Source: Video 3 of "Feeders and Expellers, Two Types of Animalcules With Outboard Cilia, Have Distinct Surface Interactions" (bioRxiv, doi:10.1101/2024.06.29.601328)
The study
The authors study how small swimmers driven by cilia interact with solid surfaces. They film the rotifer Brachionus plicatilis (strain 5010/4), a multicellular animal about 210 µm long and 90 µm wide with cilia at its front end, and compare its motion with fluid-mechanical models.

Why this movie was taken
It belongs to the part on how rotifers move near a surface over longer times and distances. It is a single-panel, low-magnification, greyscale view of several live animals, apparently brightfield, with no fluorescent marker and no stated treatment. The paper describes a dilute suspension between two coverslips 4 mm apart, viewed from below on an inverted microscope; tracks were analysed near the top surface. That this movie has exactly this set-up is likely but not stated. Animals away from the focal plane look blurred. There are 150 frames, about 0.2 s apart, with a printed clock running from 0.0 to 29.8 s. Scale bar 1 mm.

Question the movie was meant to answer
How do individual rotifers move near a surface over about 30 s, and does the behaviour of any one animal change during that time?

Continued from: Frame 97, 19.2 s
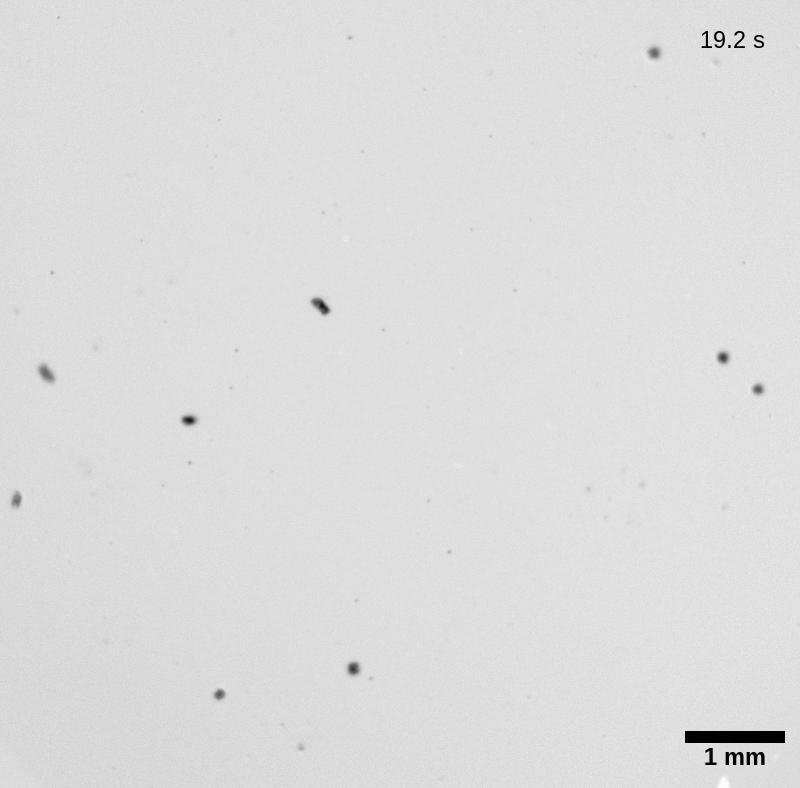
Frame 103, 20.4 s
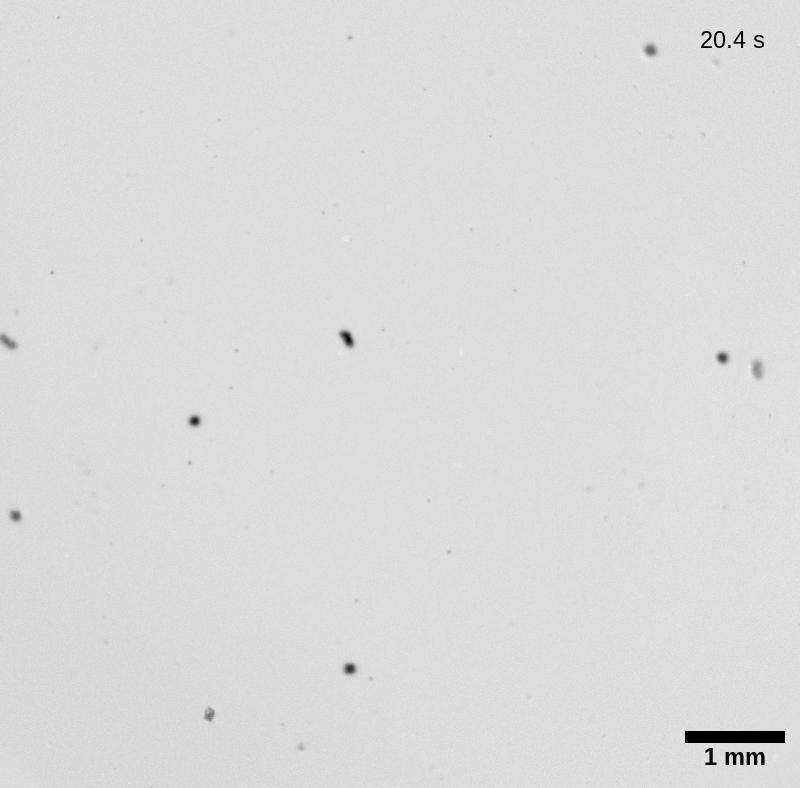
Rotifers continue to exchange holding for travel independently, and the two upright neighbours near the right edge show that a close pass need not trigger release. The outer one stays end-on until 19.6 s, then tips into profile and moves off at about 0.3 mm/s, becoming paler and blurred, so it probably also leaves the surface. It comes within about 0.4 mm of the other, which barely shifts. Any flow from the corona or body is apparently too weak at that range to dislodge it.

Two others enter the upright hold. The dark rotifer left of centre stops by about 19.8 s, and the one at the lower-left edge slows from roughly 0.25 mm/s and stops by 20.0 s. Slowing alongside foreshortening again fits redirected thrust.

A compact outline alone does not mean capture: the bottom-left animal keeps moving at about 0.2 mm/s, probably only partly tilted. The formerly stalled central animal sustains 0.35 mm/s, so its recovery was real. The lower-centre holder passes 11 s, drifting only 0.05 mm.

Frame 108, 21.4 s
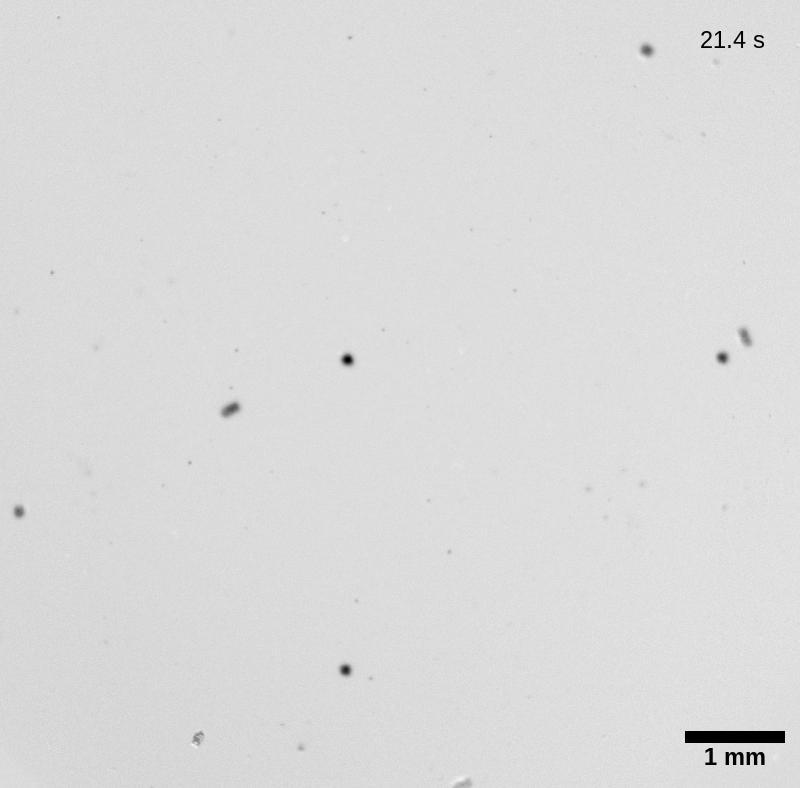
One rotifer now returns to the state in which it began: the central animal that was upright for the first 8 s, then swam, stalled stretched-out and swam again, turns end-on once more. It slows from about 0.3 to 0.13 mm/s as it foreshortens, and is nearly end-on by 21.4 s, though a lasting hold is not yet shown. Its earlier stall therefore was not a fixed defect, and redirected thrust explains this slowing.

The animal left of centre does the reverse after less than 1 s of holding. It creeps while still compact at 20.8 s, is in profile by 21.0 s and leaves at about 0.55 mm/s, so its cilia were probably already beating.

The outer right swimmer passes within about 0.3 mm of its upright neighbour, which stays put, strengthening the case that a close pass need not cause release. It sharpens again, so its earlier blur did not mean lasting departure.

The lower-centre holder, now past 12 s, drifts another 0.05 mm while nearby debris stays fixed, again suggesting thrust-based holding rather than firm anchoring.

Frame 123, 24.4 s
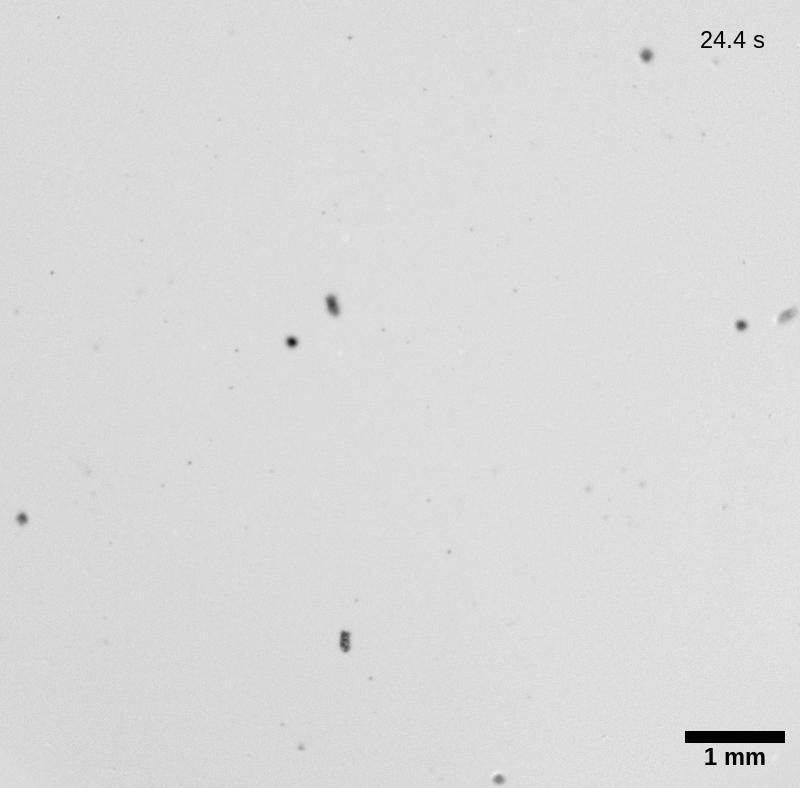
Three upright rotifers let go within about 0.4 s of each other, while four other upright animals in view stay put, so no common jolt is likely. The lower-centre holder, upright for about 14 s, begins to tip by 23.4 s and then swims off in profile at roughly 0.3 mm/s. It has no neighbour within about 1.8 mm, so release needs no nearby animal.

The other two may be different. Near the right edge, the outer swimmer turns upright and stops by 22.2 s; its neighbour, about 0.35 mm away, starts to tip at 23.0 s and has tipped out by 23.4 s. The central holder, upright for about 2 s, is already shifting at 23.4 s and then leaves at about 0.6 mm/s, nearly opposite to its arrival. The left-of-centre swimmer is then still approaching, about 0.55 mm away, and becomes end-on and stops only by 23.6 s. Corona-driven flow could have tilted them, so my view that it is too weak at this range needs caution; two cases may still be coincidence.

The departing right animal passes within about one body length of the new holder without dislodging it, but its blur suggests different depths. The upper-right and left-edge holders only creep.

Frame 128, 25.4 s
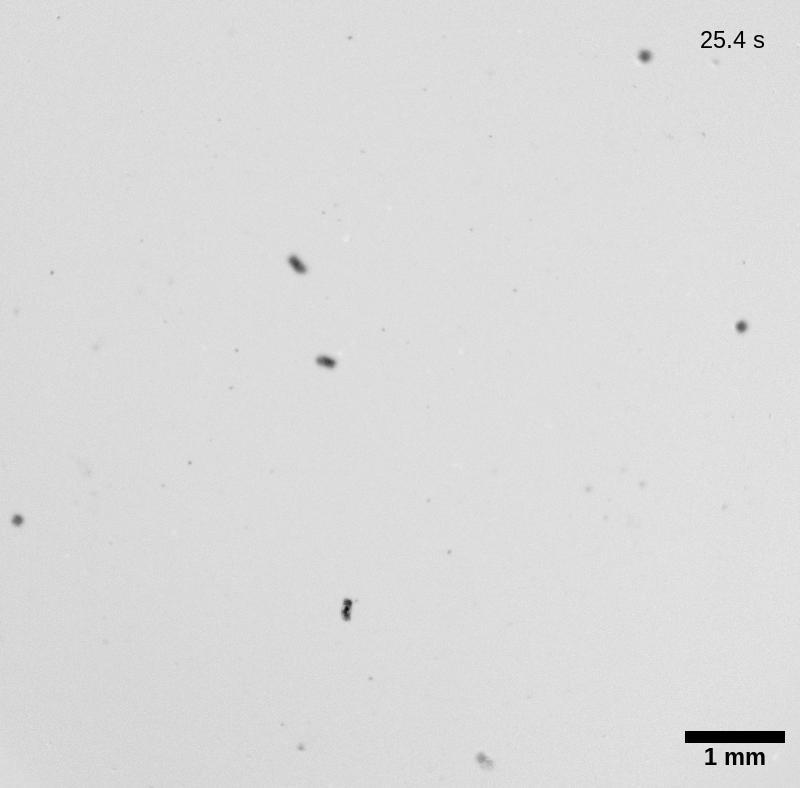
Two more upright rotifers release, and together they weaken my suggestion that a neighbour's flow tips holders out. The left-of-centre animal is still end-on at 24.6 s, tilts by 24.8 s and reaches about 0.5 mm/s by 25.0 s. Its former neighbour is by then about 0.6 mm off and receding, so a flow effect is possible. The animal near the bottom, however, tips out over the same second with no visible neighbour within about 2 mm, reaching about 0.4 mm/s. Near the right edge, the holder stays put, now for about 3 s, while its neighbour swims out of view. Spontaneous wobble or active bending probably suffices for release.

Earlier releases persist as swimming. The central animal curves away at about 0.5 mm/s, its axis turning with its path, while the lower-centre one glides straight and sharp at about 0.3 mm/s. The left-edge holder creeps about 0.05 mm while end-on, so it is probably not firmly anchored; the upper-right one barely shifts.

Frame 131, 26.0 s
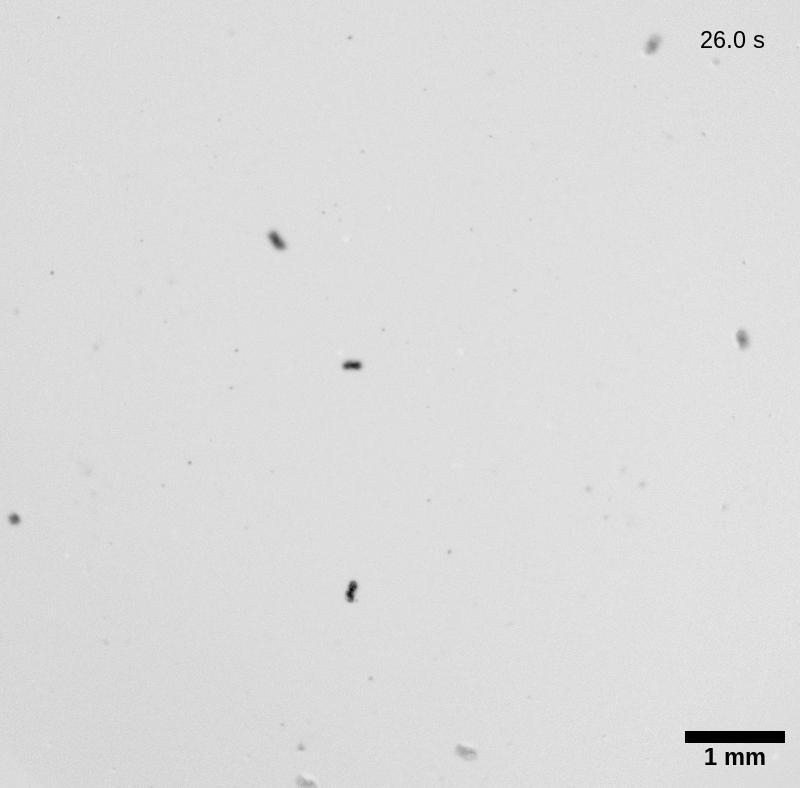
Two more rotifers leave the upright hold, again independently of any visible neighbour. The right-edge holder starts to tip by 25.6 s, after about 3 s upright, and moves off at about 0.25 mm/s while still only partly elongated. The upper-right one, nearly fixed for about 7 s, creeps at 25.8 s and then covers 0.1 mm by 26.0 s, about 0.5 mm/s. They are almost 3 mm apart, and no other animal is in view nearby, so self-generated tilt is again the likely release, with the corona probably already beating.

Both turn pale and blurred within 0.2–0.4 s, too soon to have swum far in depth, whereas the lower-centre animal was sharp once released. A side-on body gives light a shorter path, but holds probably also occur at different depths, perhaps at both coverslips.

Only the left-edge rotifer stays upright, creeping about 0.04 mm. The central swimmer sharpens as it curves at about 0.45 mm/s, so it probably changes depth while travelling.

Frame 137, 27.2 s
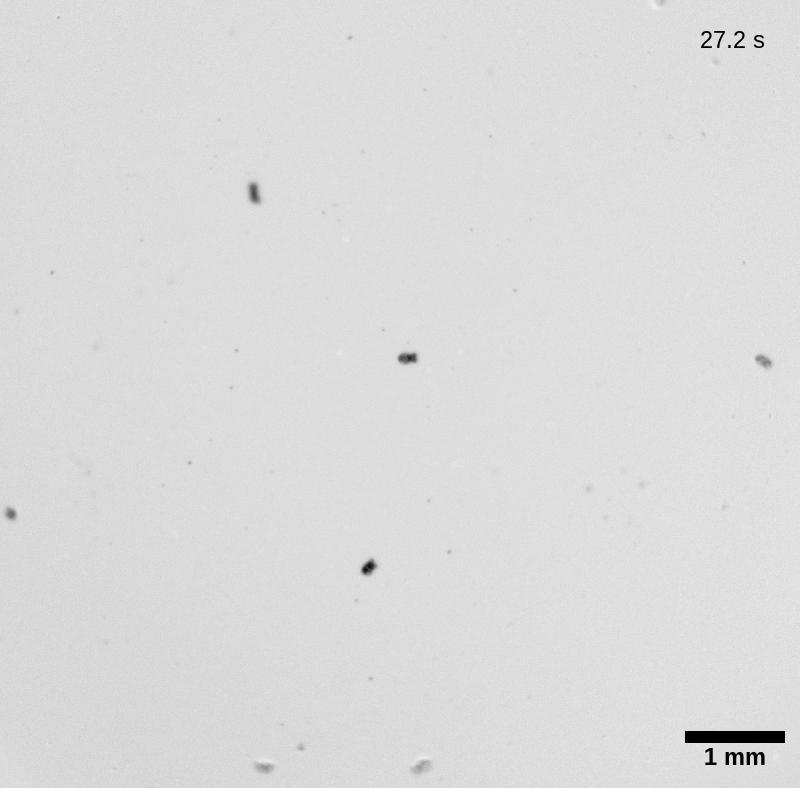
Travel now dominates: seven of the eight rotifers in view are swimming, and none completes an upright capture or release, so chance can leave almost every animal free at once. The two released just before keep going, at about 0.25 mm/s near the right edge and 0.4–0.45 mm/s at upper right, where one swims out of view, so both releases led to sustained swimming.

Several swimmers curve gently, their body axes turning with their paths by roughly 25–35°. The upper-left and lower-centre animals bend one way, while the right-edge animal and the right-hand of two strongly blurred ones at the bottom bend the other. The central swimmer and the other bottom one keep nearly straight paths. Uneven thrust across each corona or a bent body probably causes the turns, rather than a shared current.

The lower-centre rotifer slows from about 0.3 to 0.23 mm/s as it foreshortens, perhaps beginning to pitch upright, but it is not held. The left-hand bottom animal also slows, from about 0.4 to 0.2 mm/s. The left-edge holder only creeps about 0.06 mm and looks slightly longer, too little to call a release.

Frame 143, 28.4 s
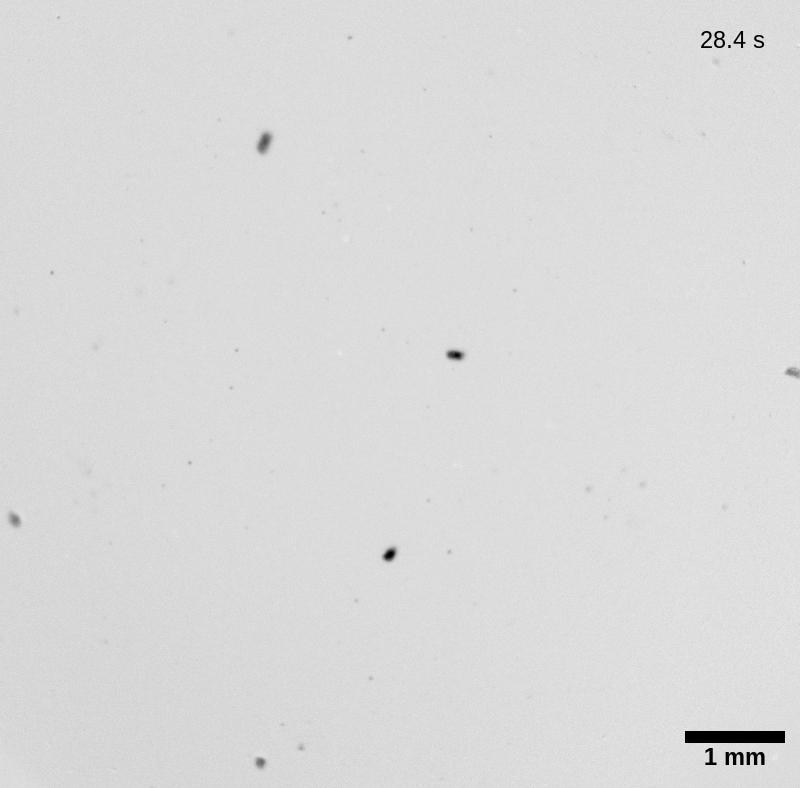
A rotifer near the bottom left enters the upright hold, so the nearly all-swimming phase lasted only moments. It is already slow at 27.2–27.4 s, about 0.15–0.2 mm/s while still elongated, then turns end-on by 27.6 s and barely shifts for 0.8 s. Its braking again begins before it is fully upright. Its pale, blurred image darkens within 0.2 s, too fast for much swimming in depth, so the body turn itself probably causes much of that change. The other swimmer nearby continues out of view at about 0.4 mm/s.

The left-edge holder creeps only about 0.07 mm but lengthens from 28.0 s, so it may be starting to tip out. The lower-centre rotifer slows further, from about 0.25 to 0.15 mm/s, without stopping, so partial tilt still does not guarantee capture. The central and upper-left swimmers keep about 0.35–0.45 mm/s, one nearly straight and the other turning its axis by 30–40°.

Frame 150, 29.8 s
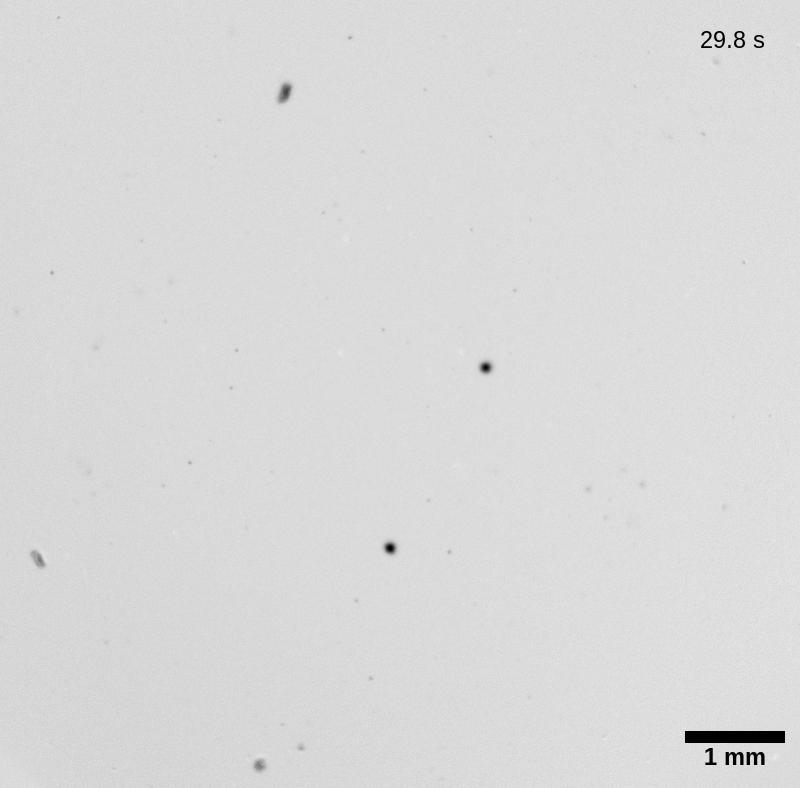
Individual rotifers cycle repeatedly between travel and holding, and two return to the upright state as the movie ends. The lower-centre animal, which swam for about 5 s after its 14 s hold, finishes its slow pitch: it shortens, slows from about 0.15 mm/s and is end-on and nearly still by 29.2 s. The animal now at the centre, which stopped upright twice on its way across from the left edge, keeps about 0.35 mm/s until 29.2 s, despite some foreshortening, then becomes compact and almost stops within 0.2–0.4 s, its third hold in 10 s. They are about 2 mm apart with no close neighbours, so capture needs no encounter. The abrupt second stop probably reflects rapid final rotation or contact with a surface, redirecting thrust.

The left-edge animal does the reverse: after about 8 s upright, it completes its tilt and swims off at about 0.33 mm/s, so its slight lengthening was the start of release. The bottom-left one remains compact for about 2 s, while the upper-left swimmer keeps 0.4 mm/s. Holds lasting seconds, ended by tilt, fit a weakly stable upright state, although active steering remains possible.

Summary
A rotifer swims by pulling itself with its ciliated corona, so body tilt largely sets how much thrust carries it along the image plane. In profile, most animals travel at about 0.25–0.6 mm/s. As they foreshorten they slow, and end-on they nearly stop, probably because the corona now pulls them toward a surface.

The right-hand animal tips out by 0.6 s, turns end-on by 3.8 s and travels again by 5.6 s. A lower-centre one is held from 9.2 to 23.4 s, swims for about 5 s and is upright again by 29.2 s. One near the bottom edge is upright from the start until 15.6 s, the longest hold. Entries and exits are mostly unsynchronised and need no contact. Fast restarts suggest the corona keeps beating during holds. Upright animals also slide slowly, some in loops about 0.1 mm across, which argues against firm foot attachment; in the study's close-up, an end-on rotifer spins about its axis roughly once in 6 s, a likely cause of such loops.

Tilt does not explain everything: the central holder, after release, stalls while elongated from about 9 to 18 s, and speed also varies in profile. Cilia and depth are unresolved, so the mechanism remains inferred.

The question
Individual rotifers alternate between travelling roughly parallel to the image plane and standing end-on, nearly in place, so behaviour clearly changes within one animal. Upright holds last from under a second to more than 15 s. The lower-centre animal shows this well: swimming at 8.8 s, held at 15.4 s, swimming at 25.4 s and end-on at 29.8 s. The central holder present at 0.0 s changes most: upright for 8 s, swimming at 8.8 s, stalled until 18 s, swimming, upright again from about 21.4 to 23.4 s, then swimming to the end.

The movie answers the second half clearly and the first partly. Without a side view, it cannot show which surface, if any, holds each animal, how far away swimmers are, or whether blurred animals have left. Animals also cross the field edges, so long-run frequencies are uncertain.

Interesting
1. The former central holder nearly stalls while elongated (about 9–18 s), just after its body bends, then swims at 0.35 mm/s. It could be attached by its foot, partly pitched or beating weakly. The stall is clear, its cause is not. High-magnification side views with tracer beads would show foot contact and ciliary flow.

2. Upright holds redirect the animal, and often turn it back. Across about 25 holds, some 60% changed heading by more than 120°, against a third expected for random exits, though a few animals left almost straight on. Pitching on past upright could cause reversals, while spinning during long holds should scramble direction. Holding could work like a reorientation step, helping a grazer search. Confidence in the reversal bias is moderate to low, because a few animals supply most holds and the fraction shifts with how headings are measured. Entry and exit angles from hundreds of holds, sorted by duration and compared with free turns, would test it.

3. Two holders release near another animal (23.0–23.6 s): one about a second after a neighbour stops 0.35 mm away, the other while a swimmer is still approaching at about 0.55 mm. Corona flow might tip them, but other close passes had no effect and isolated animals also release, so confidence is low. Release rates against neighbour distance, or a controlled pipette flow, would test this.

